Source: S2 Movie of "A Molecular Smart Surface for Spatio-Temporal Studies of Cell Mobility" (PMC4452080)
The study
The authors make gold-coated glass surfaces whose chemistry can be changed while cells are attached, and test how ligand type, ligand density and starting pattern relate to cell behaviour. 3T3-Swiss albino mouse fibroblasts are seeded on printed, fibronectin-coated circular islands. The surrounding monolayer (99% tetra(ethylene glycol), 1% hydroquinone) resists cell attachment until a short electrical pulse lets an RGD peptide, an integrin ligand, be coupled to it.

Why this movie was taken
It is the linear RGD case. The surface was activated and linear RGD-oxyamine was immobilized with the patterned cells already in place; a companion movie shows islands without added ligand. Single greyscale transmitted-light view, no fluorescent marker; four round cell islands are in the field at the start. Islands are 160 µm in diameter, if as in Movie 1; no scale bar or clock is printed. Filming started 4 h after RGD immobilization, stated as one frame every 5 min for 3 days. The file seems to hold each image twice, so the exact time per frame is unsure.

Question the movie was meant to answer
What do the patterned cells do over time once linear RGD is present on the surface around them?

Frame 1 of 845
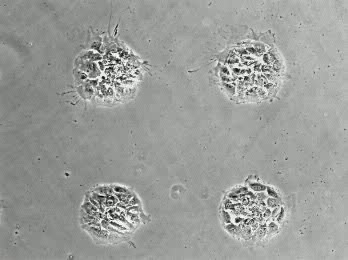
Four colonies of 3T3 fibroblasts sit crowded on fibronectin discs, each cell gripping the protein through integrins that couple it to its actin cytoskeleton. Fibroblasts normally crawl by pushing out actin-driven protrusions, anchoring them with new integrin adhesions and pulling the body forward with myosin. Here the ethylene glycol monolayer denied them anchorage beyond the disc, so the colonies took its round shape. Coupling linear RGD to that monolayer offers integrins a foothold outside, and the experiment asks whether, and how, cells use it to leave.

Four hours after RGD coupling, the colonies are still essentially confined: cell bodies remain packed inside near-circular borders and the ground between islands is bare of spread cells. The rim cells, which alone have free edge, are already reaching out, though. The upper two colonies extend thin processes and ruffled, veil-like fringes past the border, some well into the gap between them, while the lower two are smoother, with only a few small protrusions. Those processes are probably filopodia and early lamellipodia, but a still image cannot exclude retraction fibres left by withdrawn edges. Reaching out is not in itself a response to RGD, because rim cells on the ligand-free companion surface also send out thin processes while staying on their discs. The difference between colonies may reflect local ligand density or cell crowding; neither can be judged here.

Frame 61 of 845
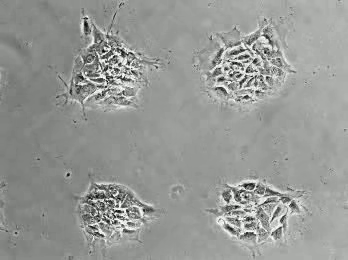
The rim fibroblasts now turn probing into traction, and the colonies lose the disc's outline. Cell bodies follow their processes past the border: one cell stretches beyond the top of the upper left colony, and broad lamellae carry the upper right colony outward. This favours exploratory protrusion over retraction fibres for at least some of the earlier processes, and suggests that integrins are holding on the RGD ground, where myosin can pull against them.

Departure is not yet a commitment. A cell leaves the lower right colony and stretches out on an ever thinner tail; late in the interval it is gone from the outside within one saved image, and a bright, rounded cell sits on the rim where the tail was rooted. It almost certainly recoiled along that tether when its front adhesions gave way, its myosin tension then rounding it up. On the opposite side, a long process shortened as cells massed at its base. That initially smooth colony is now loosening, its cells elongating as gaps open, so early fringes did not predict which would move. The lower left colony stays compact, with one persistent pointed outgrowth.

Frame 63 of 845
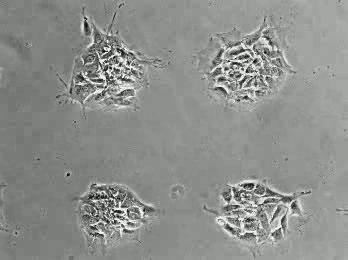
The rim fibroblasts keep remodelling their leading processes while their cell bodies barely move, so over this short interval the colonies are probing rather than leaving. In the lower right colony, the rim cell facing the open gap replaces a faint, split fringe with one thicker, straight process. On the opposite side, the slender process now bends upward at its tip instead of pointing straight out. A plausible cause is that weakly held branches retract while actin assembly and integrin adhesion continue where the RGD grip is better, giving the cell one dominant front. Image compression sharpens between these frames, so part of the apparent thickening may not be real.

A thin process also enters the field opposite that rim cell, probably from a fibroblast on a neighbouring island out of view. The other three colonies hold their outlines, and the cell stretched above the upper left colony has not advanced, which suggests that its forward pull and rear attachment are roughly balanced.

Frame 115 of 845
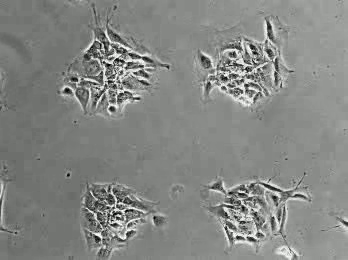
The fibroblasts now convert probing into escape, one cell at a time. The cell stalled above the upper left colony breaks contact early in the interval and crawls out of view, so its apparent force balance was only a pause before the rear let go. In the lower left colony, the cell body follows its pointed outgrowth slowly, until it lies just beyond the rim. Upper right cells move into the fringes spread earlier. Protrusions therefore seem to mark local exit routes: new adhesions on RGD probably hold while myosin pulls the body forward and rear adhesions yield.

Adhesion remains reversible. A cell extends from the upper left colony's side, rounds up outside it, and compact cells then sit nearer the rim; retraction or division could explain this. The lower right colony has two bright, rounded cells that later flatten, probably mitoses, though I cannot resolve daughter pairs. Its open side becomes a strand of elongated cells, and a cell that travelled away below it now looks rounded, with a trailing tether.

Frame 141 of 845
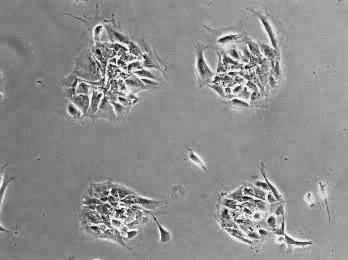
The lower right colony now sheds single fibroblasts while the cells left behind draw back toward the disc. Two rim cells on opposite sides pull their bodies clear early and crawl off as spindles. The one heading toward the upper left colony still draws out a long thin tail that reaches back to the rim for most of the interval, as its front advances faster than its rear adhesions release. The other leaves the tip of the outward strand, then rounds up late, near a cell that came in from outside the field and is rounding too. Division or loss of grip could explain that.

Its departure was followed by a shorter, smoother rim, and a broad pointed protrusion on the far side also retracted. Protrusions are therefore less reliable exit routes than I suggested. Cell–cell tension and better grip on fibronectin probably recover cells that have not fully detached. Below, the rounded cell flattens again at the strand's foot, where elongated cells now fork outward, so it had not died.

The lower left escapee, still tethered, stretches into a tadpole shape. In the upper left colony, rounded rim cells flatten again, while the cell at its top rounds up beneath thin processes that are now probably retraction fibres.

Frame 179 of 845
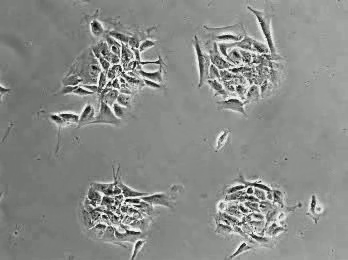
The detached fibroblasts move by repeated attachment and release. The escapee between the islands loses its long tail, shortens, stretches into a spindle, rounds up, then stretches again on a new heading, travelling only a short way. Its single tail probably set its direction; once that adhesion yields, the front can re-form elsewhere. Beyond the lower right colony, the earlier escapee and the cell that came from outside are both rounded for a while, side by side, and then both flatten, so two cells remain two. That favours temporary loss of grip over division; in other cells, partial loss of adhesion makes even non-dividing cells round up much as mitotic ones do (PMC10165398).

The lower left escapee breaks its tether early. A spindle later lies below that colony, probably the same cell curving back, though it skirted the edge of view.

The lower right colony regains its round shape: its strand disappears as cells draw in, though a tip cell may have left, and upper rim cells lie along the border. Even so, another spindle peels off its lower edge. Meanwhile the upper left colony fragments, its flank cells separating into spokes and a short file extending from its lower corner. Colony cohesion therefore probably competes with individual crawling, with different local outcomes.

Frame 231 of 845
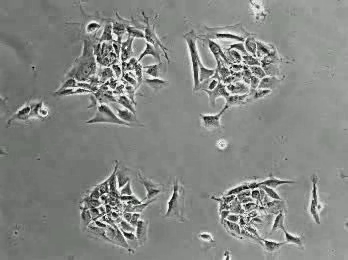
Fibroblasts now leave all four colonies, most often by advancing first and letting go last. The upper right rim spindle spreads a broad front while its tail still holds the colony, snaps free, changes heading twice, then rounds up. A lower rim cell there is also pulling out, but remains tethered. From the upper left colony, the file stretches until its link to the colony breaks late; two cells then draw together outside, which suggests that cell–cell contact carried the follower along. Single cells also leave both lower colonies.

Leaving does not guarantee sustained crawling. The lower left escapee stays beside its colony, turned across its exit direction, while the cell between the islands remains rounded almost throughout. That long rounding makes ordinary mitosis unlikely; it more probably reflects poor grip or damage.

The upper left spokes stay anchored, with concave edges between them that probably mark myosin tension. Gaps now open in the lower right colony, so its earlier rounding was temporary.

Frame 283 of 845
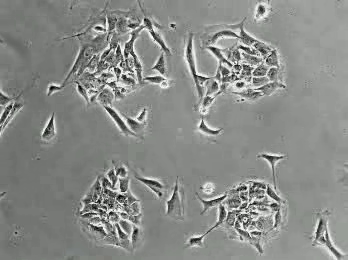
The fibroblasts now pull apart the joints between them, while two colonies tighten around the cells left behind. In the upper left colony, a fibre crossing the side gap thins and breaks late, leaving its cell as a free-lying spindle. The broad cells at the lower edge narrow together and slide outward in near-parallel, so neighbours can leave as a group. Below the upper right colony, the tethered cell bends into a crescent whose tip still points to a rounded neighbour.

The lower right colony shows the sequence clearly. A cell from its lower edge walks out on a lengthening tether, meets a long spindle that rounds up beside it, and then loses the tether; the cell left at the rim narrows and withdraws. On the upper rim, a cell turns outward, spreads a broad T-shaped front and draws its rear into a long, still-attached tail. Actin assembly is probably widening the front while rear adhesions resist myosin. The gaps close. The lower left colony rounds up too, as its spike withdraws.

Contacts between escapees are temporary: the pair beside the upper left colony parts in the second half. The long-rounded cell slips about 45 µm toward the lower right colony within one saved image and stays round, so it was barely gripping the ground.

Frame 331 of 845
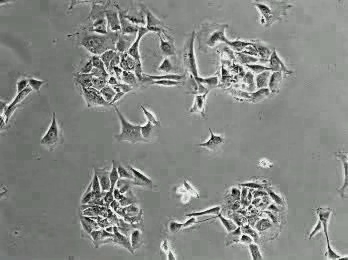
The fibroblasts now show what cell–cell links do under load: when one breaks, the partners recoil. Two lower left escapees join into a chain reaching back to their colony. The long-rounded cell near the lower right colony at last spreads and touches the chain's outer end, just before the chain parts abruptly: one cell stays beside the rim, while the outer one apparently contracts against its new neighbour, forming a bright cluster. The upper left flank behaves alike: its long tether breaks midway, the outer cell joins spindles farther out, and the colony edge loses its concave arc as cells there spread flat. Both fit release of myosin tension.

A thin thread still ties the crescent-shaped cell to its rounded neighbour and fades only late, after which the cell hardly moves. The T-shaped cell freed its rear early, then alternated between spindle and rounded forms, ending rounded.

Between the upper colonies, a rounded cell spreads alongside a spindle, and the pair almost bridges the gap. Bright patches in the upper right colony may be rounding, death or division.

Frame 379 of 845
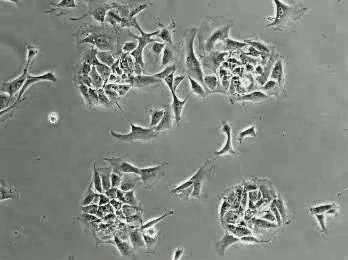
The fibroblasts now show that leaving a colony is reversible and can end in another one. The lower right strand comes apart early: one member apparently rounds up at its home rim, while the other stretches a long tether, loses it and rounds up near the lower left colony. That cell, as best I can follow it, then respreads against the neighbouring rim and joins it, probably as new adhesions and cell–cell contacts form.

Other rounded cells also regain their grip. The bright cluster between the lower colonies flattens quickly, then slowly polarises into a fan, which argues against death; at least two cells had met there, so division need not explain its several bodies. The rounded T-shaped escapee respreads and crawls up beside the spindle. The lone cell between the left colonies does the reverse, rounding and staying so, with no daughters visible.

Meanwhile, cells between the upper colonies elongate and branch until they nearly or fully bridge the gap. The lower right colony rounds off again, though a new cell spreads from its lower edge.

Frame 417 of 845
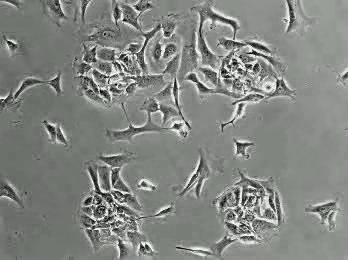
The fibroblasts now pull on their remaining contacts hard enough to open the upper right colony's fringe. A small round gap between its rim cells widens early, then breaks open, leaving one cell as an arch tied back by a thin leg. The smooth curved edges suggest actin cables under myosin tension, probably between RGD adhesions that hold at a few points.

The lone cell between the left colonies stays rounded almost throughout, then appears as two similar cells side by side. Division is the simplest reading, although such long rounding would mean a slow mitosis and no pair of separate round daughters is seen before the cells flatten; two cells stuck together remain possible.

Escapees again meet colonies. The spindle below the upper right colony withdraws its long end, compacts, and reaches a point sent out by the rim; another comes to touch the lower right colony's outgrowth. On the lower left, a top cell breaks away as a spindle and shortens, while stretched neighbours stay linked to a T-shaped cell, which probably pulls them outward.

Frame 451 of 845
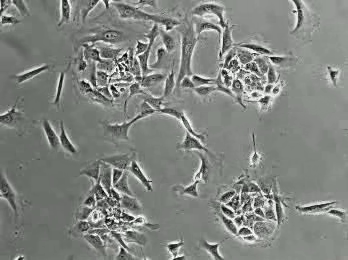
The fibroblasts now arrange themselves as tensed chains between colonies. One bridging cell between the upper colonies withdraws its lower end and comes to lie across the top of a bare gap; smooth inward-curving edges suggest actomyosin pulling between a few firm anchors. Below the upper left colony, a bright compact cell spreads, then heads outward at the tip of cells that become a continuous arch, nearly reaching the pair between the lower colonies. Whether it leads by pulling is a guess.

Poorly anchored cells return. The spindle under the upper right colony shortens and is absorbed into the rim. On the lower left flank, the tethered T-shaped cell first elongates, then apparently recoils abruptly to the border late, while the top escapee respreads against its colony. By contrast, the lower right colony's lower outgrowth draws down to a barely visible thread, and the colony rounds up again. On its far side, a thin rim process reaches briefly toward a separate pair of spindles, then withdraws.

The presumed daughters between the left colonies spread into parallel spindles that stay side by side, as expected of sisters but not proof of division.

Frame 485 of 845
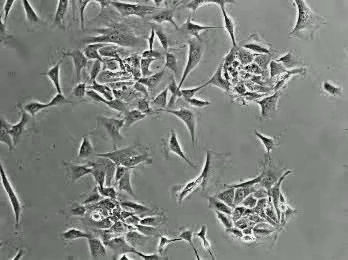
The fibroblasts now repeatedly make and break the links between them. The arch below the upper left colony thins at one joint and parts: its end cell keeps a long tail that then shortens, while the freed partner becomes a separate spindle. The pair below draws into one crescent. These changes fit myosin tension shared along the chain until its weakest contact yields.

The lower right colony briefly catches the separate pair of spindles beyond its rim. A thin rim process meets them, the three line up as one taut strand reaching the edge of view, and within a single saved image the strand is gone and a bright, compact mass sits on that rim. Recoil into the colony is the likely explanation, though a member may have left the view. The colony then spikes outward again, toward the lone cell above, which has flattened.

The presumed daughters pull apart on a long thread that finally breaks: one joins a chain beside the upper left colony, the other comes to rest near the lower left colony. Between the upper colonies, the bridging cells narrow into taut, tapered struts; the inner arch snaps, but its cell later re-extends a thin process.

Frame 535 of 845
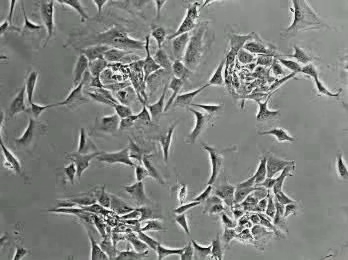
The fibroblasts now break and remake contacts as groups as well as singly. The outgrowth above the lower left colony loses its anchorage in steps: its stalks narrow to thin columns, the left one parts first, and the cells beyond stay joined as a bridge with a smooth, concave lower edge. Their cell–cell junctions apparently outlasted the link to the colony. The colony edge then flattens, and its flank cells align into a pointed bundle outward.

Left of the upper left colony, a stretched cell loses its tail, compacts and rounds up briefly, then respreads as one spindle against a neighbour that was there throughout. No daughter appears, so this too was probably loss of grip after the tail let go rather than mitosis.

The strut above the upper right colony disappears early, probably by snapping under tension. Late on, cells on the opposite flank reach the isolated cell beyond and form a chain with it. The crescent between the lower colonies opens into separate cells, one end approaching the lower right rim, while the lone cell above that colony loses its tether and turns crosswise.

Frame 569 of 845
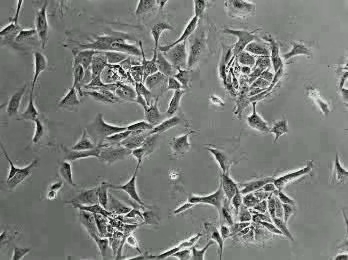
The fibroblasts between the colonies now pull into a ring around a nearly bare gap, its smooth, inward-curving edges fitting shared myosin tension between a few anchors. On its left, one cell stretches down from the arch and reaches the lower left colony, restoring a link lost earlier; the arch cells above bunch into a broader sheet. On its right, the lower right strand joins a fan-shaped cell, which had parted from a partner when their long tether failed. That partner stays compact, and the fan detaches again late. Inside the gap, one cell frees itself from its neighbours, rounds up, briefly respreads twice, and then stays round amid short radiating processes. Those partial recoveries favour poor grip, and no daughters appear, though mitosis remains possible.

The upper right colony loses its side links and rounds off; the outer chain cell becomes a free spindle, then brightens as it contracts. Late and abruptly, the lower left bundle withdraws, leaving a compact pair outside, probably after recoil, though division is possible. The lower right colony instead extends its spike.

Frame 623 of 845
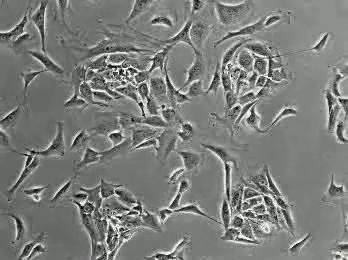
The fibroblasts' ring gives way early, and they rebuild links across the same gaps from new anchors. The cell restoring the arch's link to the lower left colony lets go above and folds into that rim. The upper cell of the lower right strand tears loose from the colony, spreads into a fan and hardly moves. Later a spindle from that colony extends up to meet it, so this reconnection comes from the colony's side. The strand's side arm thins and snaps; its freed pair joins cells below, completing a chain that nearly or fully spans the lower colonies. The rounded cell in the gap settles beside the earlier, detached fan and respreads as one cell, favouring temporary poor grip over mitosis.

Below, by contrast, a spindle rounds into a smooth ball, cleaves into two equal round daughters and both respread. This is the clearest division so far, and shows that the cells proliferate on the new ground.

The lower right spike withdraws quickly into its rim. The upper right colony's flank escapee advances on an ever thinner tether, while its broad top cell separates late as a long spindle. Between the upper colonies, a round gap opens behind smooth inward-curving cells, probably under myosin tension, as their bridge reaches the upper right rim again.

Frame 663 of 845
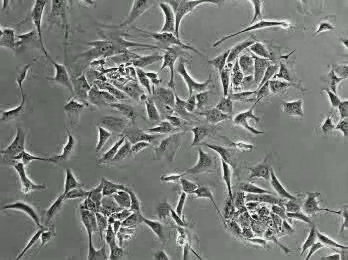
The fibroblasts now lose the round gap between the upper colonies and rebuild the bridge lower down. The contact regained at the upper right rim lets go almost at once; then the gap's right-hand cell parts from its upper partner, contracts into a block on a thin stalk and slowly restretches inside the space. Meanwhile rim cells below extend until they nearly or fully meet the lower bridging cells. Contacts probably fail where few adhesions carry shared myosin tension, while fresh protrusions find new anchors.

Elsewhere, spindles line up from the arch toward the lower left colony, touch its flank, then part; the arch-side cells shorten while the outermost stays with the colony. The upper right flank escapee breaks its long tether early, and the crescent below it rounds up, then respreads as one cell, favouring poor grip over mitosis.

The lower right colony compacts again, yet an isolated cell crawls in to its outer rim. Capture thus continues alongside escape.

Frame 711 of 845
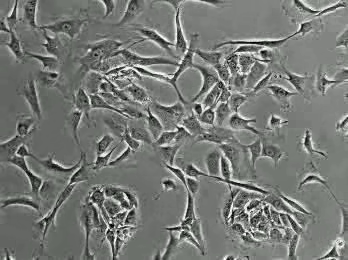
The fibroblasts rebuild the round gap between the upper colonies, so its loss was only temporary. The compacted right-hand cell stretches upward first, then bends into an arch that closes a smooth ring with the left-hand strut and stays closed. Above it, a thin process reaches the upper right rim early and broadens into a lasting bridge. Adhesions at both ends probably now bear shared myosin tension that had broken the earlier contacts. Later, spindles from the upper left flank pull taut against the same strut, opening a second gap, while the upper right colony's lower edge blends into its neighbours.

The lower left colony does the opposite. Its side bundle lets go early and remains outside as a strand, which late on meets neighbours from two sides. Its opposite process joins the lower chain, then loses the rim; the apparent freed cell shortens abruptly into a compact form. In that chain, a bright rounded cell flattens into a branched cluster, through respreading or division. A long spindle settles along the lower right rim.

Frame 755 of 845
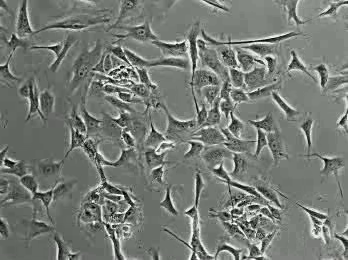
The fibroblasts between the upper colonies show how pull is balanced across a strut. Early on, the upper left flank's lower spindle lets go, leaving only fine threads, and the kinked strut straightens at once, as expected when a sideways load is removed. Its cell body then gathers above while the lower leg thins without breaking. The right-hand arch cell draws back and spreads, and it and its neighbours gradually fill most of the round gap.

The lower left colony regains its link to the upper cells abruptly. Within one saved image, a granular stalk and veil join its top to the cells above, while the rest of the field hardly changes; the veil splits into two thin columns, then becomes one taut, granular cord. A side process withdraws and the outer strand parts. Shared myosin tension probably straightens the cord, but what the granular material is, living cell or remains pulled from the crowded core, cannot be told.

The lower chain loses its upper contact midway, and the rounded cell beside it apparently respreads, favouring poor grip. The long cells along the lower right rim reach neighbours outside, then separate late. A bright, granular cell there could be rounding, dividing or dying.

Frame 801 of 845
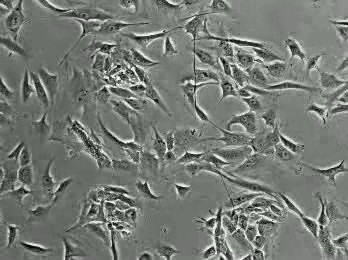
The fibroblasts between the upper colonies replay the strut's balance of forces. Two upper left spindles first pull taut and bend it; the lower lets go midway, the upper thins and nearly or fully parts late. As the strut's body gathers at its top, its leg draws into a fine, straight thread that still holds, and a slender rim cell beneath helps reopen a round gap.

The lower left colony's cord breaks early. The cells above pull into a compact bundle and the colony rounds off, as expected if both sides shared myosin tension. Beside the lower right colony, the strand leans into the rim while its tip cell broadens upward; its thin tail then vanishes. That cell apparently joins the band above, leaving compact, spiky cells behind. The band's long cells now reach the outer group again.

The bright, granular cell there flattens, arguing against death. A bright patch in the upper band gives way to small adjacent cells, possibly daughters.

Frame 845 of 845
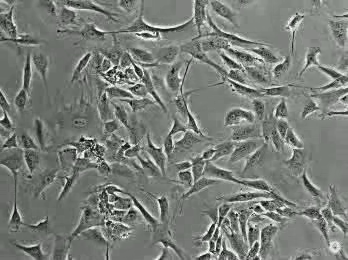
The fibroblasts end the movie still exchanging anchors. Midway, the strut between the upper colonies loses its long upper run: its thread now starts at the arching upper right cells, and its body sits lower, bent where a fine side thread meets it. The upper hold probably failed or slid to those neighbours. Above, cells form a new smooth concave edge, as expected from myosin tension between few anchors.

Over the lower right colony, the band's thin tether breaks from the rim midway, dangles and disappears late, and the outer group's contact shifts from the band to the colony rim. A bright cell in the band gives way to small adjacent cells, suggesting division. A lower left rim cell elongates outward to join neighbours, while late bright, rounded cells remain unresolved between mitosis and lost grip.

Dense colony cores persist amid a connected, spread population. On the ligand-free companion surface the cells stay on their discs for as many frames, so coupled ligand probably permits this reversible escape, recapture and networking, although one control field cannot exclude other differences between the cultures.

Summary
The 3T3 fibroblasts probably move by extending actin-driven fronts, gripping fibronectin or RGD through integrins, and pulling with myosin until rear adhesions or cell–cell links yield. At the stated 5 min per frame the movie lasts about 70 h, or about 35 h if duplicated images halve the time, so I give frames.

At frame 1 (4 h after RGD coupling) the colonies fill round discs, and only rim cells reach outside. From frames 61–179 single cells stretch out, break free and crawl, often pausing or rounding up; most rounded cells that can be followed respread as single cells, so rounding usually means lost grip. By frame 231 all four colonies have shed cells. From about frames 331–417 escapees link into chains, touch colonies and are sometimes recaptured, while bridges grow between the upper colonies. Through frames 485–801 these links repeatedly tighten, snap and re-form around bare gaps. By frame 845 spread cells, added to by arrivals from outside and by divisions (one clear, about frames 587–609), occupy somewhat over half of the ground outside the original discs, while dense remnants persist at the original sites.

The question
Once linear RGD is present, the patterned cells leave their islands asynchronously, first mostly as individuals, then also as linked groups. Migration is intermittent and often reversible, and ends in a network connecting the colonies rather than their complete dispersal. Frames 1, 61, 115, 179 and 231 show confinement giving way to escape; 379, 417, 623 and 845 show recapture, bridging and spreading.

The movie answers the descriptive question clearly. The companions help with the cause: without ligand, cells still send out processes but stay on their discs for as many frames, with only 1–5% of the outside ground showing cell-like texture, much of it background, against about 3% rising to 58% here. On cyclic RGD they also disperse, to about 42%. So escape probably needs ligand but is not special to the linear form. Each condition is one field, starting crowding differs, time per frame is uncertain, cells cross the field's edges, and without markers neither adhesion nor secreted matrix can be assessed, so the forms' speeds cannot be fairly compared.

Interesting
1. Cells form smooth, inward-curving arches around bare gaps (frames 417, 623, 711, 845). They may share actomyosin tension between few anchors. I am fairly confident of tension, given recoil and straightening, less of the cables. In other patterned cells such arcs reflect cable tension balanced against cortical tension, and some arcs persist even without myosin IIA (PMC8391736). Laser cutting, isoform-specific myosin loss and actin–paxillin imaging would test this.

2. Escapees return to colonies, and the lower right colony repeatedly loosens and rounds off (frames 179–379). Cell–cell adhesion or denser fibronectin may recapture weakly anchored cells. I am confident of the reversals, though some identities are inferred, but unsure of the cause. Tracking nuclei while varying RGD density and blocking N-cadherin would separate these.

3. Granular, refractile clusters persist in some colony cores. The one above the lower left colony at frame 845 can be followed back: it appears abruptly at frame 721 as a granular cord joined to that colony's core, then recoils upward when the cord breaks at about frame 767. It was therefore mechanically linked to contractile cells, but it could be dying cells, their remains or crowded, stacked living cells; I have low confidence in any of these. Viability and caspase dyes, with confocal imaging, would distinguish them, and show whether crowding kills cells that do not leave.

